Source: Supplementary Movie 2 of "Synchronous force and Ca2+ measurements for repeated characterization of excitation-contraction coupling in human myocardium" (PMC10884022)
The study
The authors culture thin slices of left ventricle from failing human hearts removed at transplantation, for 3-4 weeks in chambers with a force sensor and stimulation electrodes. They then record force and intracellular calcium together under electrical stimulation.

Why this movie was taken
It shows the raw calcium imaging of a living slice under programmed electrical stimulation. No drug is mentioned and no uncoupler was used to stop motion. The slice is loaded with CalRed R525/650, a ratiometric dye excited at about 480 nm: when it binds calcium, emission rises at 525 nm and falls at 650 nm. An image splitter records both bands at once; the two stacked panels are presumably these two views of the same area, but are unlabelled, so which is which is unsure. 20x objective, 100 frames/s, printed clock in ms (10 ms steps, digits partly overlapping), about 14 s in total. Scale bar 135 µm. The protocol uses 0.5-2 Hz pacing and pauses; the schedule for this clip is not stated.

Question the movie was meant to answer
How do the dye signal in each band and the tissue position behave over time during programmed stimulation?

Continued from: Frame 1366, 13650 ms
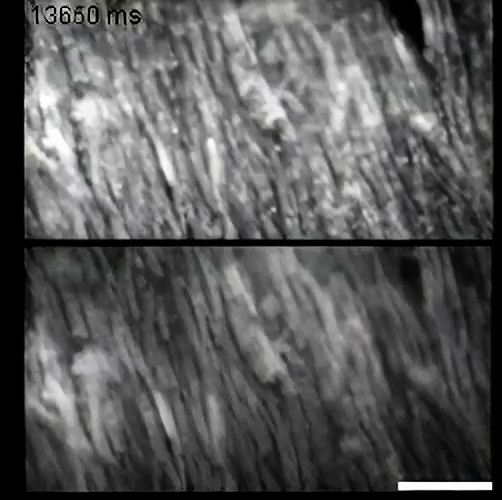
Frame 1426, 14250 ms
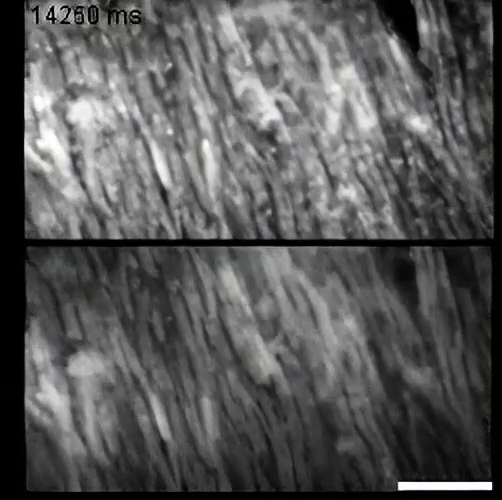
The muscle fires its twelfth beat and is partway through relaxing at 14250 ms. The cells stay at rest until about 13980 ms, when the brighter panel has already darkened by about 5% and the other has lightened by about 4%. By 14040 ms they lie roughly 13 µm away, about 10 µm of it along the strands. Near 14160 ms only 3 µm of the axial shift is left but they sit about 17 µm to the side, and about 7-8 µm of that remains at 14250 ms with no axial shift. So local fibres have probably re-lengthened while myosin in the wider slice is still releasing tension.

Strands in the brighter panel are about 9% darker at 14040 ms and still about 3% darker than at rest at 14250 ms, and the other panel stays about 2% lighter. Roughly a quarter of the peak ratio change is left, so calcium clearance from the cytosol is probably incomplete.

All twelve onsets fit a steady 1.23 s interval, with no alternation, pause or rate change. After allowing for tissue movement, the ratio of the bands rises by about 19-21% on every beat, starting before the movement, so a calcium transient accompanies each twitch; its concentration is uncalibrated.

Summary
This living human ventricular muscle releases calcium, contracts and relaxes as one coupled sheet, twelve times in 14 s. From other work, each stimulus lets L-type calcium entry trigger sarcoplasmic reticulum release; calcium frees actin for myosin, then SERCA and sodium-calcium exchange clear it. In the movie, the first beat begins near 450 ms and the twelfth near 13980 ms, 1.23 s apart (0.81 Hz on the printed clock), with no pause, missed beat or extra beat. At each beat the brighter panel dims by about 9% and the other brightens by about 9%. Both changes start while the cells are still at rest and peak roughly 60-100 ms before the movement does. The strands first shift about 12 µm along their axis, then swing to about 21 µm from rest, mainly sideways, and are back within about 0.4 s. Half of the ratio change has gone within about 0.15 s of the start of movement, and a small tail lasts to about 0.7 s. The cells rest for about 0.8 s in the same place, with no creep or strong-weak alternation. The twelfth beat is still relaxing when the movie ends.

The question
Largely answered for timing and position. Both views move together in brief, repeatable twitches separated by stable rest, as rest near 7500 and at 11160 ms and displacement at 4230 ms show. The two bands change in opposite directions in all twelve beats, and the change precedes movement (6600, 9060 and 11520 ms), so motion or focus cannot be its main cause. This makes the brighter panel very probably the 650 nm band, though it is unlabelled. After allowing for tissue movement, the 525/650 ratio rises by about 19-21% per beat. Between beats both bands fade slowly, by about 10% (brighter panel) and 16% (the other) over the clip, probably through bleaching, so slow changes in diastolic calcium cannot be read. Calcium concentration is uncalibrated, no stimulus marker or force trace is shown, and no change of rate occurs, so responses to faster pacing or pauses remain untested.

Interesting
1. The patch follows a loop: the strands recover their position along the axis, without overshooting, while still displaced sideways. The axial shift also varies from about 8 to 14 µm across the field, so the tissue deforms and is not simply carried by a rigid mount. Local fibres may shorten and relax before other regions. The loop is secure; its cause is not. Mapping strain across the whole slice, with markers on the mount, would test this.

2. The spindle-shaped cell and a few other very bright cells change proportionally less during beats. In the unsaturated panel, the spindle-shaped cell gains about as much light as its neighbour, so steady extra light, from lipofuscin or out-of-focus cells, is a better explanation than weak calcium cycling; partial saturation hides some change in the brighter panel. Confidence is moderate. Unloaded-slice controls, lower exposure and a viability stain would separate these.

3. The rhythm is constant to within about a millisecond, which strongly favours an external pacing clock over a spontaneous focus. Yet 0.81 Hz is an unusual setting, and the companion bright-field clip, on a similar 10 ms clock, beats every 0.68 s (about 1.46 Hz). The printed times may not be true times: 0.5 Hz pacing would need about 16 ms per frame, and would lengthen every duration given here by the same factor. Stimulus timestamps, or a filmed timer, would decide.

